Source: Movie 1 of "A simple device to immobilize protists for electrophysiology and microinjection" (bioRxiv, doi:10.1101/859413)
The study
The authors build a small Plexiglas device for handling motile single-celled organisms during intracellular electrophysiology and microinjection, and test it on the ciliate Paramecium tetraurelia. Cells swim in a 5 mm wide pool whose floor is a transparent polycarbonate filter (typical pore diameter 12 µm, smaller than the cells), stretched over an outlet.

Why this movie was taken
It tests the configuration in which a peristaltic pump draws bath fluid down through the filter and pours it back at the top. The pump is switched on at t = 10 s and off at t = 40 s. Single panel, transmitted light on an upright microscope, seen from above; no fluorescent marker and no genetic modification is mentioned. No clock or scale bar is visible in the two frames supplied; the objective, total duration and playback speed are not stated for this movie. The file has many repeated frames (about 362 distinct of 2108).

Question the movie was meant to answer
How do the Paramecia behave, and where are they relative to the filter, before, during and after pumping?

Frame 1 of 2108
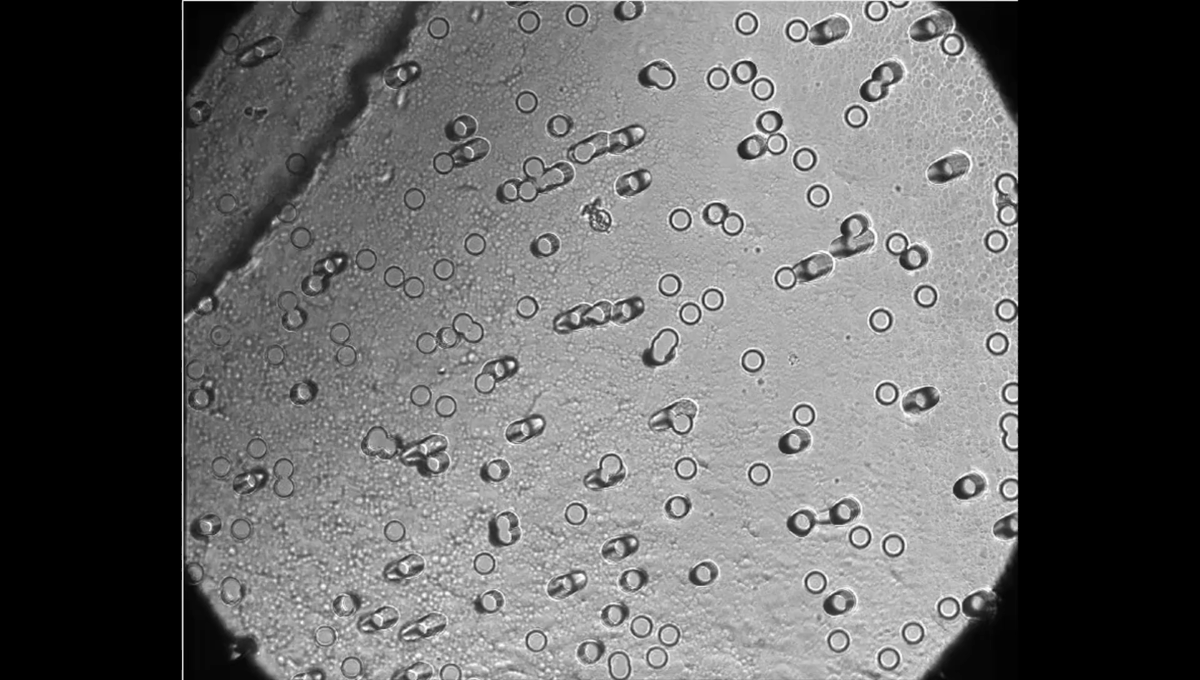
Paramecium tetraurelia is a single cell, known from other work to be about 120 µm long and 35 µm wide, that swims at up to roughly a millimetre per second by beating thousands of cilia. Its membrane sets the stroke: mechanical stimulation of the front depolarises the cell and opens ciliary calcium channels, so the cilia reverse and the cell backs up and turns; stimulation of the rear hyperpolarises it and speeds forward swimming. This motility makes it hard to impale with an electrode. The experiment asks whether fluid drawn down through the floor can overcome ciliary propulsion and hold intact cells there, and whether they swim away once flow stops.

The pump is still off, so nothing should be pulling cells down, and no Paramecium is recognisable at the filter. The numerous rings and short cylinders are pores in the polycarbonate, some running obliquely or merging where they overlap. If a typical ring is 12 µm across, a cell would span about ten ring diameters in length and three in width, and nothing here has that size and shape. The cells are probably swimming above the focal plane or outside this field, though one frame cannot show where they are.

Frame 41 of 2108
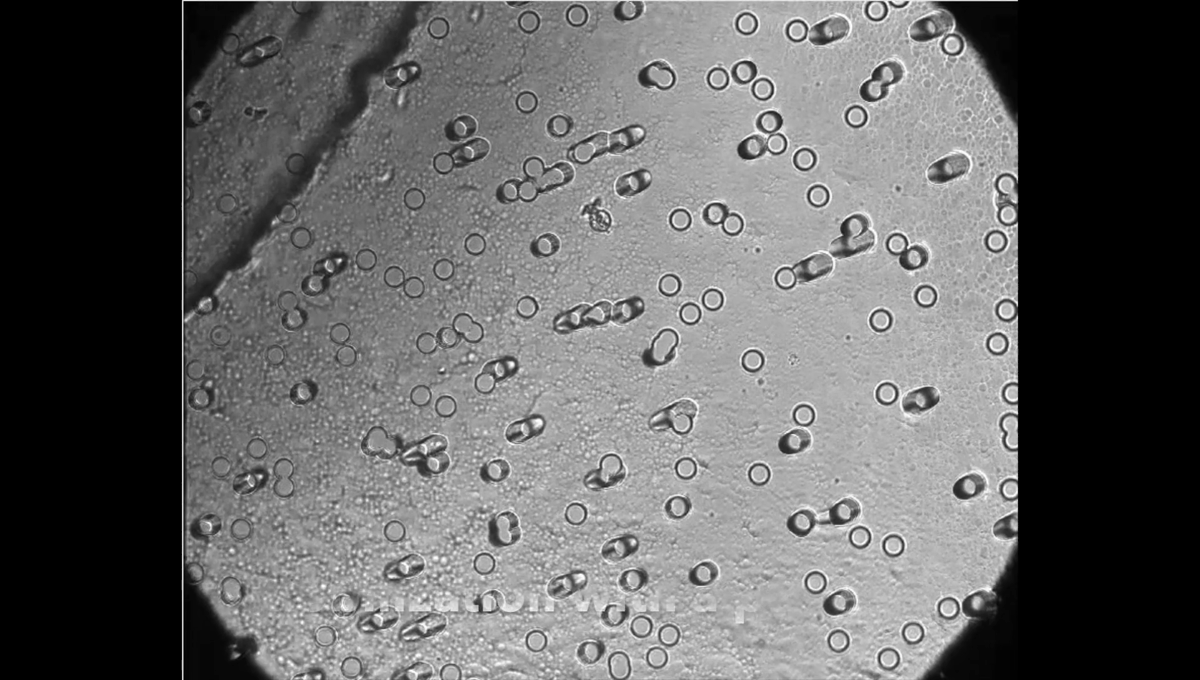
No Paramecium enters the field in focus or settles on the filter over this interval, and the system shows no clear change. Every pore and the small clump of debris lying on the filter stay in place while a caption fades in. The stretch is live recording rather than one image held under the title, because faint, very broad shading over the half of the filter away from the dark edge changes in the first half-second. That shading is too wide and weak to assign to a cell, and a drift in illumination explains it as well.

A swimmer covering up to a millimetre per second would have had about a second to cross the view close above the floor, so its absence means something, although only for this small area and short time. The stretch gives a reference for the bare filter, but it does not show that the pool above is empty or that the cells avoid the floor. With no suction expected yet, free-swimming cells are still probably above the focal plane or outside the field.

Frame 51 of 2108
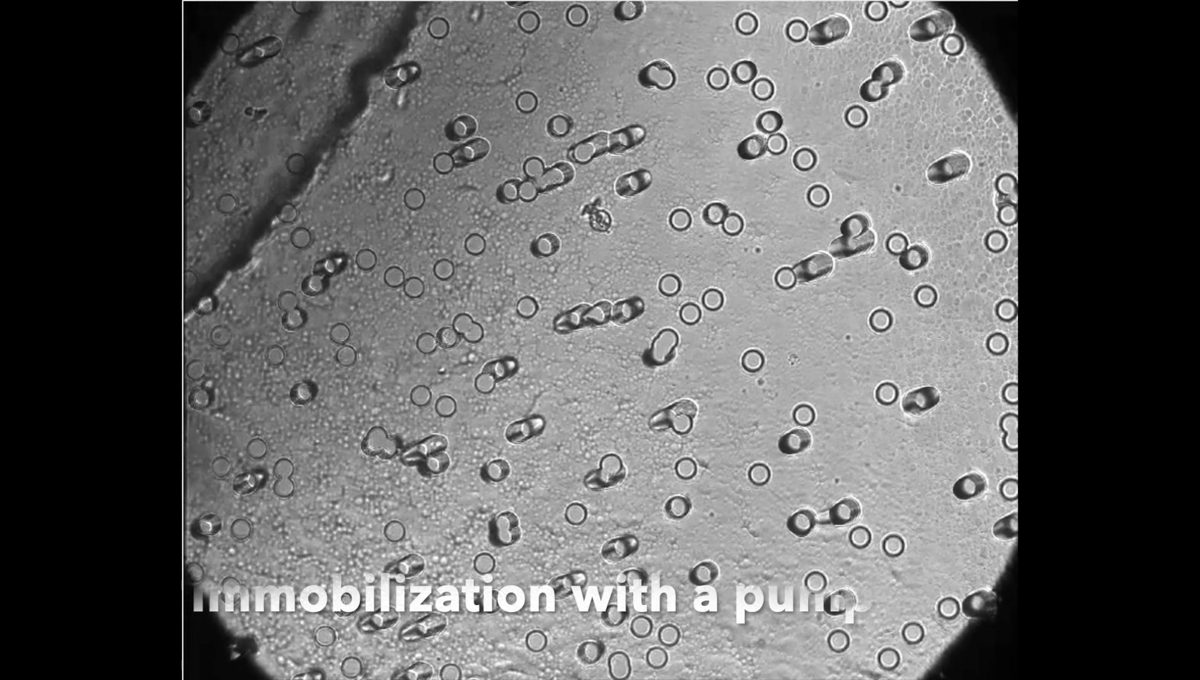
No Paramecium can be seen settled on the filter, and nothing yet suggests that suction is holding a cell. The pores and the clump of debris keep their positions, as expected for a fixed membrane with the pump presumably still off.

One cell is probably arriving in the water above. Late in the interval a soft shading appears over the filter at the margin beneath the dark edge, where nothing was visible a fraction of a second earlier, while the pores under it stay in place. A Paramecium swimming well above the focal plane would cast such a shadow, because its thick, refractile body bends transmitted light even when its outline is out of focus. The shading is confined to one spot and the rest of the field keeps its brightness, which argues against flickering illumination. With no outline or cilia visible and only its first appearance seen, the reading stays tentative. It fits the idea that unrestrained cells swim above the floor.

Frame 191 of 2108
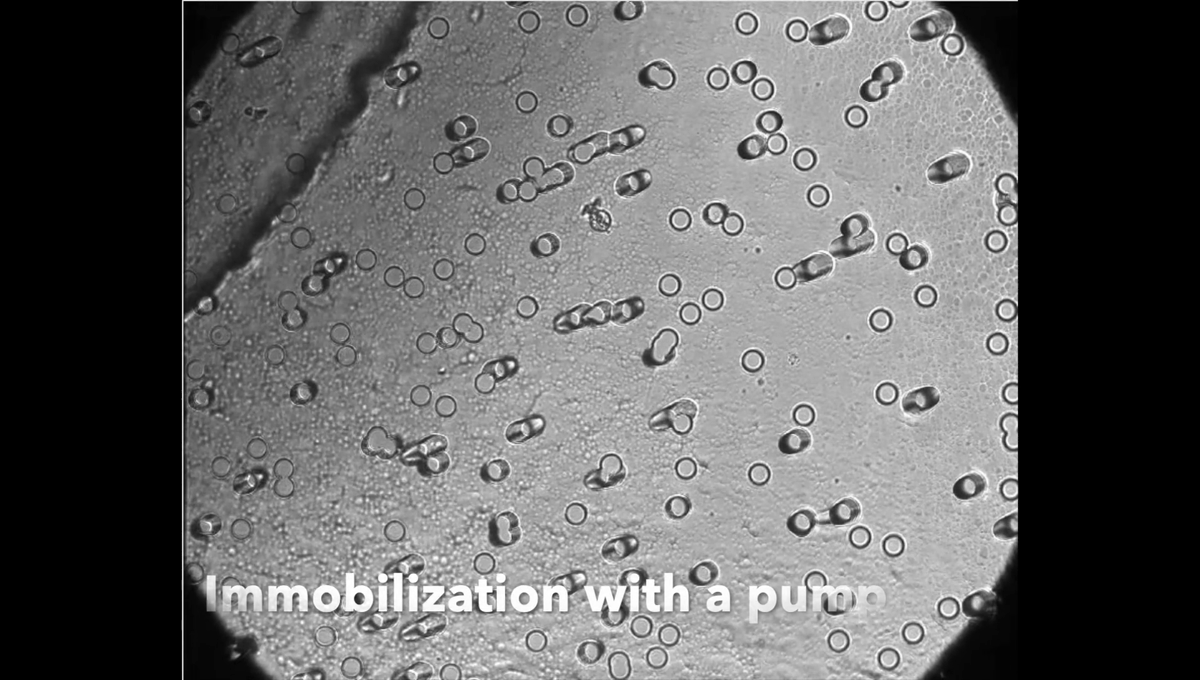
A Paramecium swims past above the filter without coming down to it. The soft shadow first seen at the margin becomes broad and dark, moves along the lower edge of the field beneath the caption and is gone within about 0.3 s. Pores stay sharp under it, so the cell is well above the focal plane. This supports the earlier reading of the shading as a swimmer and gives direct evidence, before any suction, that cells travel in the water above the floor.

For the rest of this longer stretch no cell settles on the filter or crosses it in focus. The pores and the debris clump keep their places, and nothing with a cell's length and width lies across them. The caption names the experiment but does not mark the start of suction, so the pump is probably still off, with nothing drawing the cells down. This remains a baseline for the filter: without suction a cell passes overhead, and none is seen resting on the floor.

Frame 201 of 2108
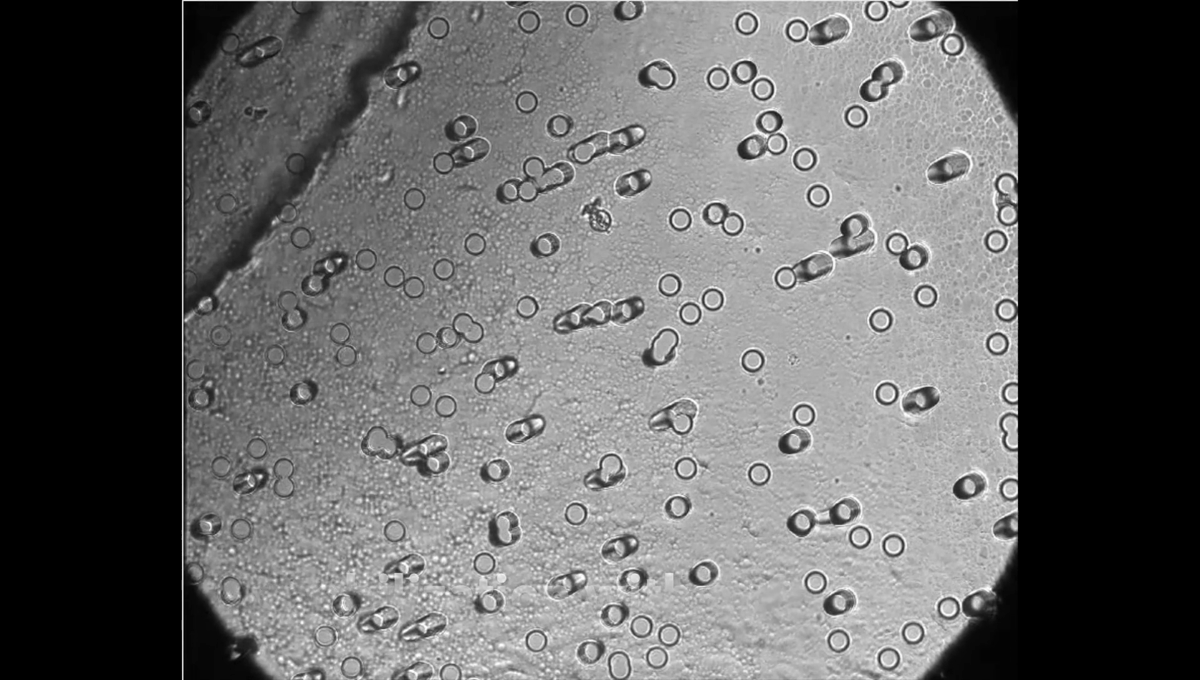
No Paramecium has come down to the filter, and the system shows no visible change over this short interval. Only the caption fades. The strip of filter it had covered now shows the same round and oblique pores as elsewhere, so no cell was resting unseen beneath the lettering. Even the longest merged pores fall well short of the roughly ten pore diameters expected for a cell.

The debris clump also stays in place, but that cannot tell us whether fluid is moving, because it may be stuck to the membrane and steady downward flow would press it against the floor anyway. The pump is probably still off, leaving the cells free to swim by ciliary beating above the focal plane or outside this field. The almost unobstructed filter is now a cleaner baseline: a cell drawn down later should cover several pores and come into focus with them.

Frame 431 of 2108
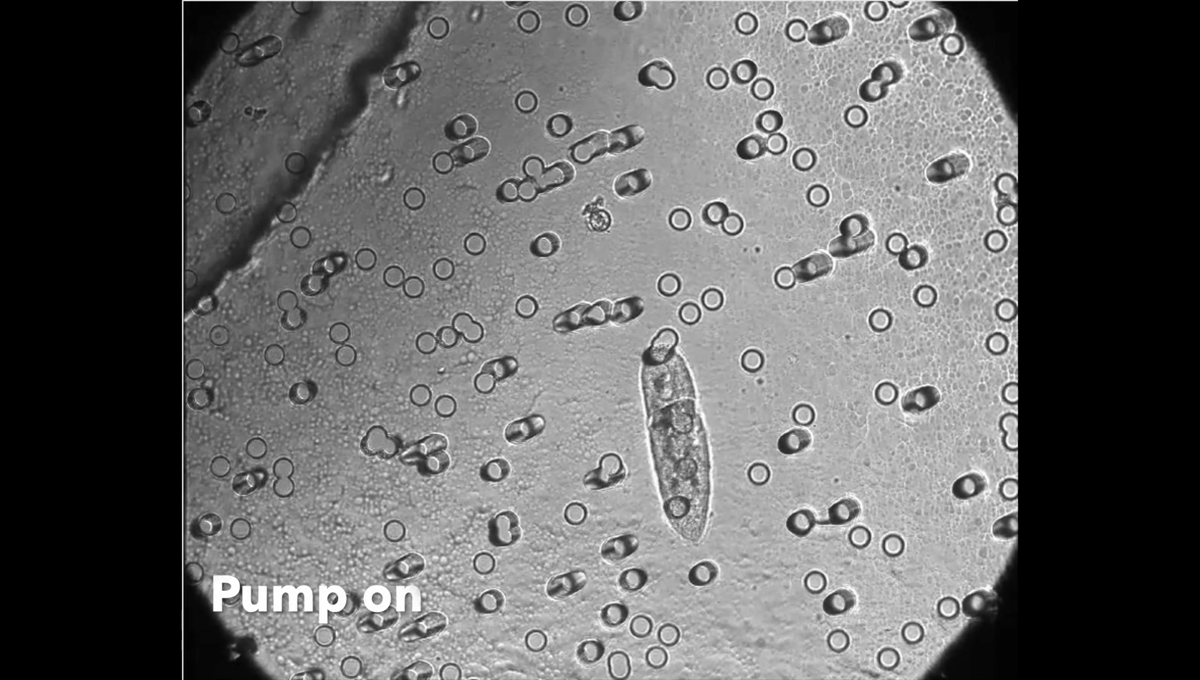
The pump now appears to start, and a Paramecium comes in along the filter. At about 10 s, if playback is real time, the previously still filter shifts very slightly, and it then goes on to pulse about every 1.5 s, as a peristaltic pump would make it do. Roughly a second later, before the "Pump on" caption appears, a cell enters at the corner of the field opposite the dark edge. It is already in focus with pores visible through its body, so it lies close to the floor.

The same cell can be followed to the centre. It slides along its own long axis at about 0.25 mm/s, then slows to less than about 0.1 mm/s while turning by some 50° in all. It matches the predicted size, about ten pore diameters long. Its cilia are probably still driving it, with drag toward the pores slowing it, although slowing on contact is also possible. It never quite stops, so suction is not yet shown to hold a cell. Its smooth outline shows no obvious damage, as expected for a cell wider than the pores.

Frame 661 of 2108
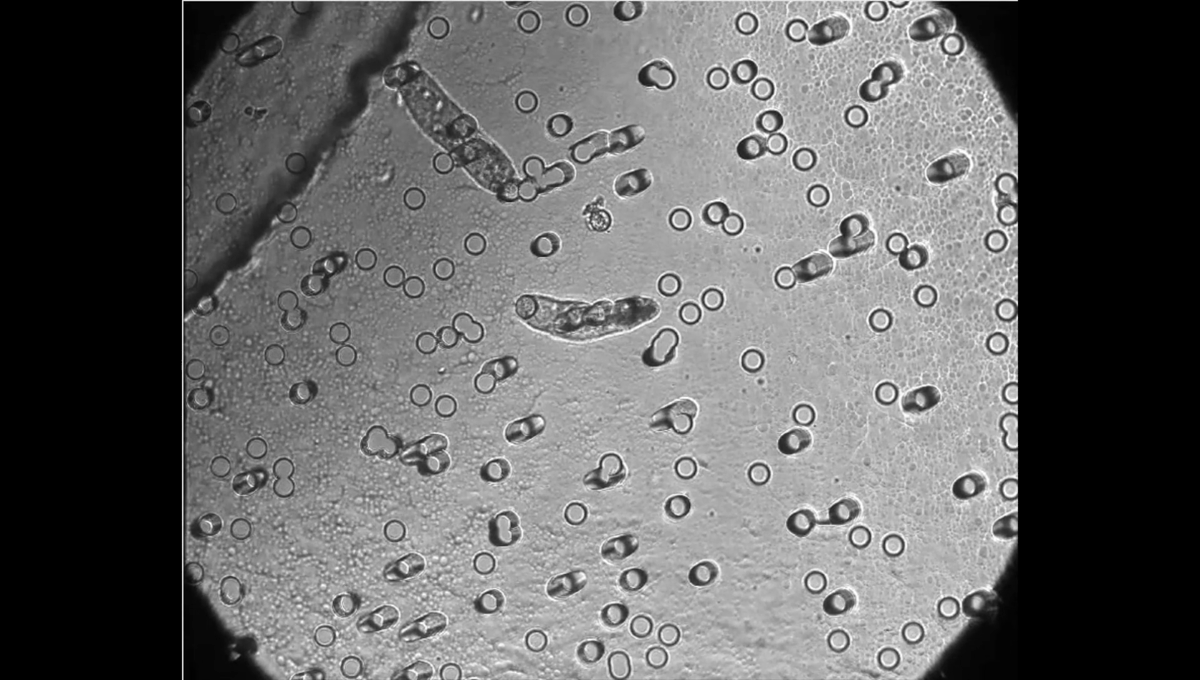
The flow now appears to overcome ciliary propulsion and hold Paramecium, although not every cell that touches the filter. The cell near the centre first swims off along the floor and leaves the field. As it goes, a different cell enters at the same margin, crosses the floor at about 0.25 mm/s to the dark edge, swings, and by about 18 s stops with its two ends over pores. It keeps essentially that position and orientation for the remaining 4 s. This sustained arrest was lacking for the first cell, and it favours suction over chance contact.

About 2 s later another cell arrives from the margin near the dark edge's upper end, its paler end leading. That end reaches a row of merged pores and stays there while the darker end swings round, so the body comes to lie curved along the pores. Probably local inflow grips the tip and bends the flexible cell cortex while cilia keep pushing, though active turning could contribute. Both cells stay whole, with no visible extrusion through the pores, but their membrane potential and ciliary beat cannot be judged.

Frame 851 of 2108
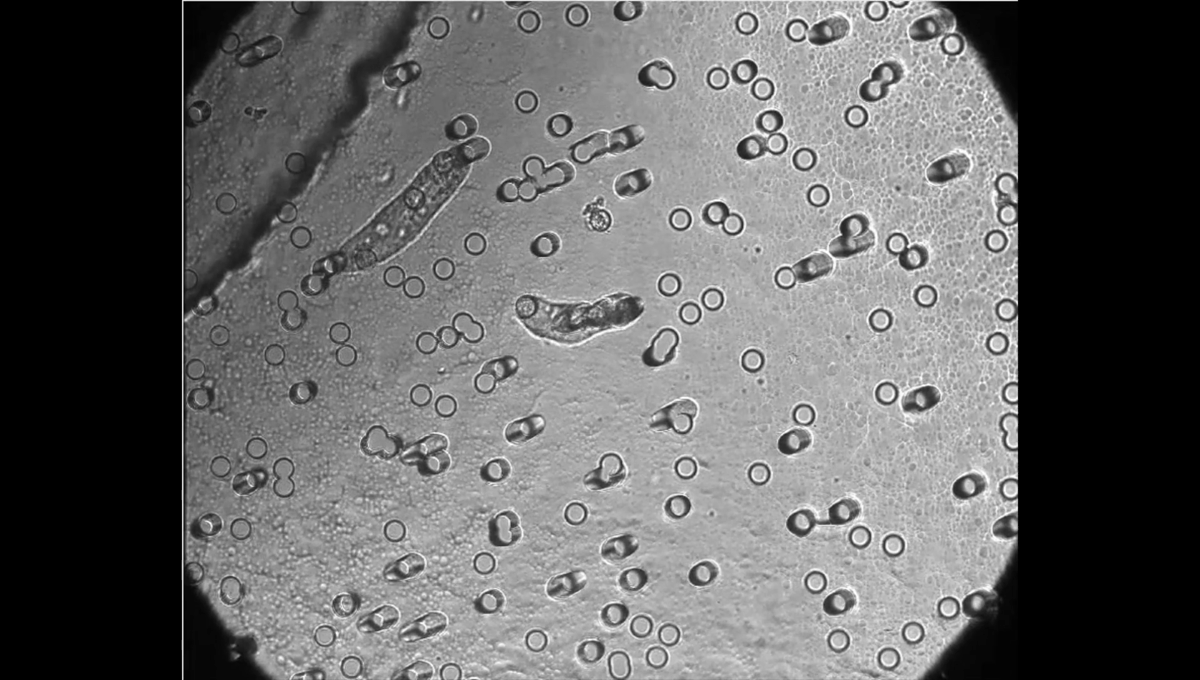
The flow now holds the two Paramecia unequally, so suction and ciliary thrust seem finely balanced. The cell near the dark edge breaks free: it shifts off the pores under its ends, slides toward the edge, turns through a large angle, then swings about one end until both ends lie over different pores. Cilia probably drove the escape, while inflow through the new pores recaptured the ends; a pull through one pore would make that end a pivot. The earlier note's sustained arrest of this cell was therefore only temporary.

The curved cell is now the better held. One end stays over its pore while the other draws in by about a tenth of the body length, early in the interval, and the body grows wider and more bent. Probably suction through the merged pores pulls its flexible cortex down, although active contraction or tilting could also shorten it. Neither cell visibly ruptures.

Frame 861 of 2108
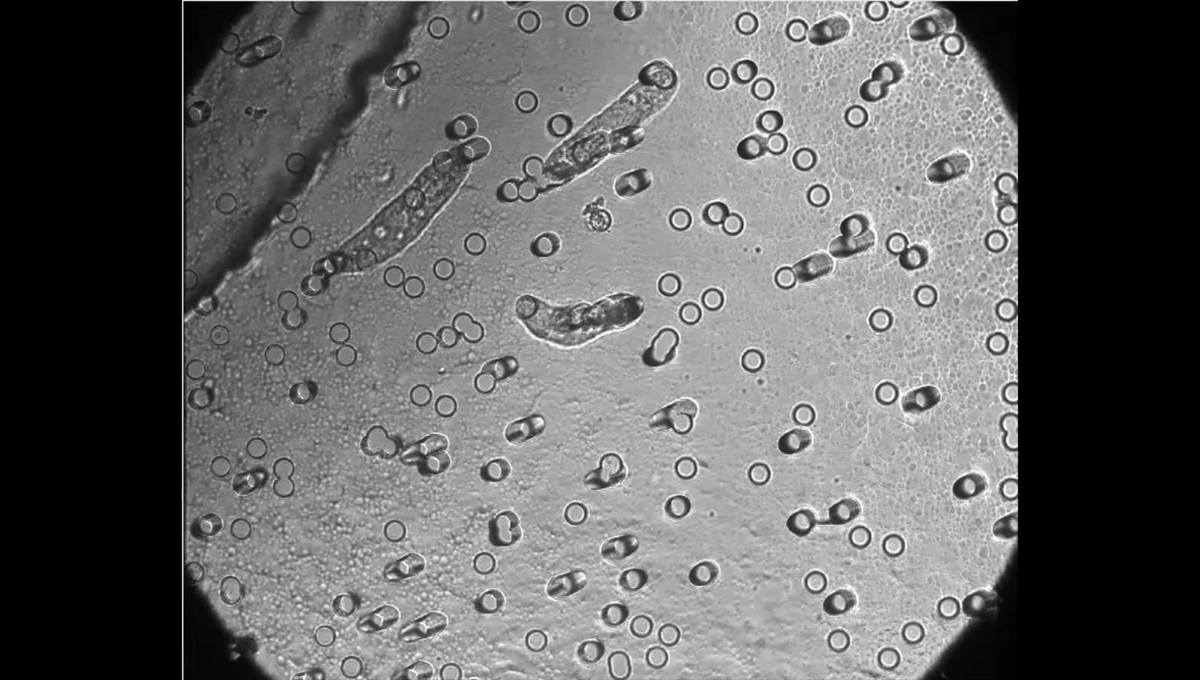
The flow is probably drawing a third Paramecium out of the water above and down onto the filter. A blurred, cell-length shadow first passes over the curved cell. Moments later the shadow is gone and a sharply focused cell lies about one body length away, turned by roughly 30°, with pores visible through its body. If these are the same cell, it descended while still travelling, so ciliary thrust and downward drag probably both set where it landed. This is the best evidence so far that free cells swim above the focal plane.

The newcomer has one end over a merged pore and the other beside a pore cluster, while its flank covers oblique pores, so several inlets could pull on it. One sighting cannot show that it is held, and an active dive remains possible. The two earlier cells keep their positions over their pores, which suggests suction now holds both, including the recent escapee.

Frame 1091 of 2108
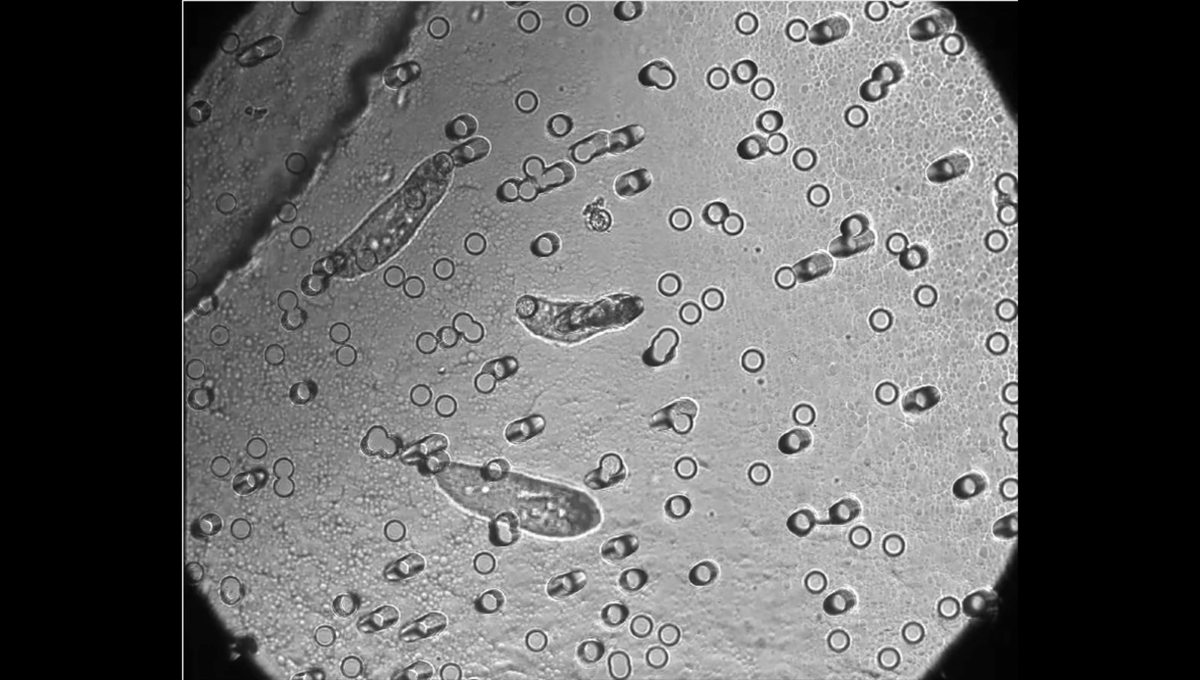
The flow captures Paramecia selectively: it still holds two cells, but the third escapes. Early in the interval the newcomer swings away from the pores under its flank and slides out along its own axis over a merged pore, leaving the field in about 2 s. Ciliary thrust probably won, so covering several pores did not guarantee capture.

The cell near the dark edge then loses its grip at one end. That end withdraws from its outer pore and the body becomes about a tenth shorter and slightly broader, while the opposite end stays put. Suction at both ends had probably kept the cell stretched, so release let its elastic cortex recoil, though active pulling is possible. It holds this shape afterwards. The curved cell stays anchored.

Late in the interval one broad shadow sweeps over the filter at roughly 0.8 mm/s without landing. Moments later a second, darker shadow enters, sharpens and becomes a plump cell in focus with its narrow end at a pore cluster. It has clearly come down from the water above. It then shifts only slightly for half a second, too short a time to call it held.

